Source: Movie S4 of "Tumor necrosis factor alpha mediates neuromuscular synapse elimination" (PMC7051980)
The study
The authors study how surplus motor axon inputs to muscle fibres are removed during postnatal development of the mouse neuromuscular junction, and test whether the cytokine TNFα takes part, using mice, cultured muscle cells and motoneuron-muscle cocultures.

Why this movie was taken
It is part of the test of whether muscle cell activity affects TNFα release. C2C12 myotubes (mouse muscle cell line) were co-transfected with ChR2-mCherry, a cation channel opened by blue light, and TNFα-pHluorin, which is dim inside acidic vesicles and brighter when exposed to the higher pH outside the cell. The cells were stimulated with about 470 nm laser light (2 Hz, 5 ms pulses, 10 pulses, 60 s interval). Only the pHluorin channel is shown (excitation 488 nm, emission 500-550 nm), as one panel in rainbow pseudo-colour; the colour bar gives intensity from 0 to 255. Confocal images were recorded one per second; 60 frames. No clock is visible in the frames supplied. A red bar at lower left in the last frame is unlabelled; its meaning and length are unsure.

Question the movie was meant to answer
Does the TNFα-pHluorin signal change with light stimulation of the muscle cell, and if so, when, where and in what direction?

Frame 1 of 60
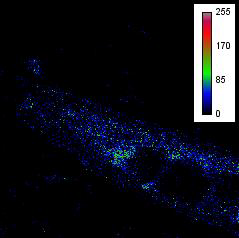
The cell is a C2C12 myotube, a multinucleate muscle fibre made by fusion of myoblasts, and it is making TNFα tagged with pHluorin. TNFα is known from other cells to be built as a membrane protein and cut free at the surface by the protease TACE/ADAM17 (PMC5436907). Acid quenches pHluorin in carriers, so fusion with the plasma membrane should brighten it, while shedding, dilution or re-internalisation should dim it. ChR2 lets blue light depolarise the fibre, probably raising calcium; the test is whether this activity drives TNFα release.

At the start, the reporter is mostly dim along the elongated cell, as expected if much of it is quenched or sparse. The strongest signal gathers in one pool beside a dark rounded area, probably a nucleus, with smaller patches in the cytoplasm passing around it. A companion recording of ChR2-mCherry in the same cell shows one broad fibre with rounded nuclei lying inside it, and ChR2-mCherry is also richest in this pool. A shared ER or Golgi store of two overexpressed membrane proteins would explain that, though thicker or folded surface membrane is also possible. A single frame cannot show release, and because 488 nm imaging light also activates ChR2, this may not be a fully unstimulated baseline.

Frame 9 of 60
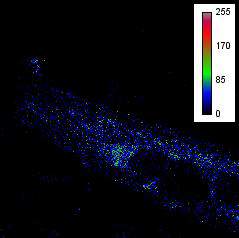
The myotube shows no net release or loss of TNFα-pHluorin over these eight seconds. Its mean signal varies by only about 2%, and the main pool and the smaller patch along the lower edge keep their places. Any fusion of acidic carriers with the surface is therefore too sparse to detect, or is balanced by shedding and re-internalisation. In the companion recording, ChR2-mCherry in this cell fades only slowly, by a few per cent, so no strong light train seems to have fallen here. The 488 nm scanning, which may itself open ChR2, has caused no rise so far.

The reporter outlines two neighbouring rounded voids, probably myonuclei, with a faint rim closing the far side of the larger one. ChR2-mCherry is excluded from the same voids, which supports reading them as nuclei. The brightest pool sits in the angle beside the first void, which favours a perinuclear ER or Golgi store, although without an organelle marker this remains a guess.

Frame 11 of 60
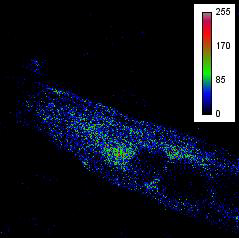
The myotube's TNFα-pHluorin signal abruptly rises about 2.3-fold between two successive images, after staying at baseline through frame 10. In the companion recording of the same cell, ChR2-mCherry falls by more than half at the same step, which marks when and where the blue light struck. If activity is the cause, depolarisation and calcium entry drove acidic carriers to fuse with the surface, relieving the quenching of pHluorin.

The shape of the rise argues against taking it simply as that. It stops at two straight boundaries across the fibre, the same ones that bound the mCherry bleaching. Cytoplasm and reporter continue beyond both, yet stay at their baseline level. Within the lit zone the rise follows how much mCherry was lost more closely than how much TNFα-pHluorin was there before: the perinuclear pool gains most in absolute terms but only about 1.6-fold, and the faint margin gains nearly fourfold. In other ChR2-expressing C2C12 myotubes, lighting a small patch raised calcium in the whole cell (PMC5593883), so a response ending at the edge of the light is not expected from depolarisation alone.

A light effect on the fluorophores is therefore a serious alternative: bleached mCherry may leave a green-emitting product, or stop absorbing energy from nearby pHluorin. Local release confined to lit membrane remains possible. The cell outline and nuclei do not shift, so contraction or focus is an unlikely cause.

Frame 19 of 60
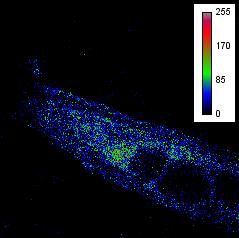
The myotube holds its TNFα-pHluorin signal at the raised level for these eight seconds, with no further climb and no return to baseline. The response is therefore a step followed by a plateau. ChR2-mCherry in the companion recording is also fully bleached by the step and loses nothing more in the lit zone, so the light train was over by then, probably delivered during a pause in imaging. The rise could thus have built up over the train's five seconds unseen, and the missing ramp says nothing about how quickly carriers fused.

If carriers did fuse, the exposed reporter has not yet been lost to shedding or to re-internalisation and re-acidification; in neurons, re-acidification of retrieved pHluorin took about 9 to 23 s in one study (PMC4117485). A stable photoproduct or unquenched pHluorin would also give a flat plateau.

The presumed nuclei and cell margins keep their places, so a passing contraction does not explain the sustained rise, and a lasting focus shift is unlikely because the cytoplasm beyond the lit zone is unchanged. The strongest signal is still the perinuclear pool, not the cell margin. Release at the surface is possible but unproven.

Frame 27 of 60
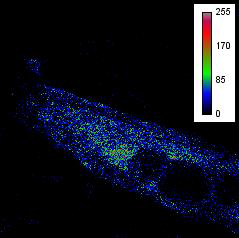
The myotube keeps its TNFα-pHluorin signal near the raised level for another eight seconds, about 16 images after the step. The average over the lit zone has slipped by only some 2%, and the slight softening of the perinuclear pool is within its second-to-second flicker.

The signal has outlasted the light train. A contraction that relaxed with the stimulus would not explain this, and the cell margins and presumed nuclei have not moved noticeably. If reporter did reach the surface, shedding by TACE and re-acidification after uptake are slow here, or are balanced by new delivery.

No discrete flash or spreading spot appears at the margin, although one image per second in such grainy signal could miss single fusions. The raised zone still ends at the straight limits of the light, with the cytoplasm beyond it unchanged. A lasting light effect on the fluorophores, or a pH rise in lit internal stores, therefore remains at least as plausible as release.

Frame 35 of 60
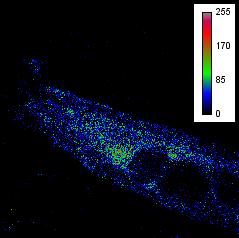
The myotube keeps its TNFα-pHluorin signal on the plateau, about 24 images after the step, with no second rise and only a very slow sag. The perinuclear pool stays the strongest signal throughout, and the cytoplasm around it nearly keeps its level.

This persistence limits what can follow the step. Reporter taken back into vesicles should dim once proton pumps re-acidified them, so if TNFα did reach the surface, either most of it has stayed there uncut or fresh delivery is nearly matching the loss. Neither needs to be true if the extra signal never depended on exposure at the surface: a store held at a higher pH, or fluorophores permanently altered by the light, would also stay bright. The signal still does not concentrate at the cell margin, so the plateau does not favour surface TNFα over these.

If the 60 s interval separates trains, no second train is due before the movie ends, so the lack of another step is expected.

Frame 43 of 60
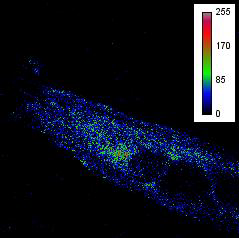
The myotube still holds most of its raised TNFα-pHluorin signal, about 32 images after the step, with no new rise; the lit zone has sagged by about 4% since the first seconds of the plateau. The brightest points within the perinuclear pool shift from second to second, but the pool keeps its size and place in the angle beside the first presumed nucleus, and the smaller patches flanking the nuclei also persist.

That fixed pattern bears on where the signal sits. TNFα newly inserted in the plasma membrane would be expected to spread sideways over tens of seconds unless tethered or held in infolded membrane, or to leave the cell if cut by TACE, yet the pool does not broaden. The pool is therefore more likely an internal store, such as Golgi, already present before the light, while the dimmer signal across the cytoplasm could still include surface TNFα above and below the focal plane.

The slow sag could come from re-internalisation, mixing with unlit parts of the fibre or bleaching; its cause cannot be told here.

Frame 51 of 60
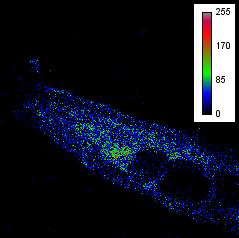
The myotube still holds its raised TNFα-pHluorin signal, about 40 images after the step, with no further rise and a slow loss of about 5% since the first seconds of the plateau. The perinuclear pool stays in the angle beside the first presumed nucleus, and the patches flanking the nuclei keep their places. The limits of the lit zone blur slightly: cytoplasm just beyond them brightens a little while that just inside dims, so some of the bright species probably moves along the fibre.

In muscle, calcium released by a short train usually falls within seconds, so the signal is not simply following calcium. It more likely reports a lasting change, such as reporter left at the surface, a store held less acidic, or fluorophores altered by the light. Repeated 488 nm scanning might keep ChR2 partly open, but the same scanning produced no rise before the step, and it leaves the unlit cytoplasm near baseline.

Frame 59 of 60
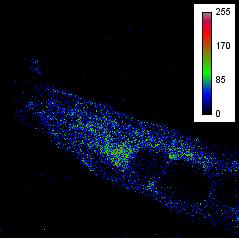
The myotube ends this stretch with its TNFα-pHluorin signal still well above baseline, about 48 images after the step and with no second rise. The lit zone has lost about 6% of its peak level, and the perinuclear pool about 8%. The pool keeps its shape, and the patch flanking the second presumed nucleus shows no matching gain, so nothing suggests transfer between pools.

Over the movie, the signal rose once, across the lit part of the cell and most in absolute terms beside the nucleus, then stayed up. The direction fits activity-driven exocytosis of TNFα. However, the rise ends at the straight limits of the light although reporter is clearly detectable beyond them, and it follows the loss of mCherry. It could therefore be a light effect on the fluorophores, and no fusion site is resolved at the margin. Quenching surface pHluorin with acid medium would show whether the extra signal is outside the cell, and lighting myotubes that express mCherry with a non-conducting channel would show whether ChR2 current is needed.

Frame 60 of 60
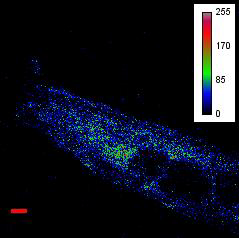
The myotube ends the movie with its TNFα-pHluorin signal still raised, about 49 images after the step. The perinuclear pool is at the low end of its recent range in this frame and the patch flanking the second presumed nucleus at the high end. Both are close to second-to-second flicker, so one frame shows neither re-internalisation nor transfer between pools. The cell margins and nuclei keep their places.

The red bar beside the cell is not cellular signal and very probably is a scale bar, since the companion recording carries the same bar in its first frame, before the light. It therefore does not mark a new stimulus.

The signal rose once and has kept about nine tenths of the gain. That fits TNFα carriers fusing with the surface and their cargo staying exposed, but a lasting pH rise in lit stores, or a change in the fluorophores tied to mCherry bleaching, would look much the same, and the light-shaped limits of the rise favour the last of these.

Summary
TNFα is made as a membrane protein and, in other cells, reaches the surface, where TACE can cut it free (PMC5436907). In this myotube, pHluorin should be dim in acidic carriers and brighten when they fuse with the plasma membrane. ChR2 lets blue light depolarise the cell, probably raising calcium.

Through frame 10 the reporter stayed at baseline, strongest in a pool beside a presumed nucleus. At frame 11 the signal rose in one step, about 2.3-fold on average over the lit zone. It then held a plateau to the last frame, with no second rise and a slow sag of about 6%, keeping about nine tenths of the gain. A companion recording of ChR2-mCherry in the same cell shows the light: mCherry lost more than half its signal at the same step, within two straight boundaries across the fibre. The pHluorin rise stops at the same boundaries, and the cytoplasm beyond stays near baseline. The nuclei and cell outline did not move, so contraction or focus is an unlikely cause.

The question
When, where and in which direction are answered; release is not. The signal increased once, between frames 10 and 11, only in the lit part of the myotube, most in absolute terms in the perinuclear pool but most in proportion at the faint margin. Bleached mCherry ties the step to the light. Because the train probably fell in an imaging pause, the rise may have taken several seconds. The direction fits activity-driven exocytosis, as the authors conclude. However, within the lit zone the rise follows the amount of mCherry lost more closely than the amount of TNFα-pHluorin present, and in other ChR2 myotubes a small lit patch raised calcium in the whole cell (PMC5593883). A light effect on the fluorophores could therefore account for much or all of it. No fusion site is resolved, and no ChR2-free control is shown.

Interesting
1. The rise has the shape of the light, not of the cell. Bleached mCherry may leave a green product, or stop quenching pHluorin: mCherry is a known energy acceptor for green donors, whose signal rises when it is bleached (PMC1995760 shows this for a yellow donor). Energy transfer is less likely if the two tags sit on opposite sides of the membrane. In the companion calcium movies of another myotube, the GCaMP rise also ends where mCherry bleaching ends and does not decay, which adds to the doubt. I am confident of the match, moderately so of the cause. Myotubes with ChR2-mCherry but no pHluorin, and ones with mCherry on a non-conducting channel, would test it.

2. The perinuclear pool brightens yet does not spread. It was there before the light, along with ChR2-mCherry, so I am moderately confident it is an internal store. Besides a fluorophore effect, ChR2 in store membranes might leak protons and raise their pH, since many channelrhodopsins conduct protons (PMC10558203). A Golgi marker, then external acid and ammonium chloride, would separate surface, neutral and acidic pools.

3. The plateau persists about 49 images after the step. Exposed TNFα may be cut or retrieved slowly, or the bright state may simply be stable. Slight blurring at the limits of the lit zone suggests that some of the bright species moves along the fibre. A TACE inhibitor, an endocytosis blocker and TNFα assays of the medium would help.

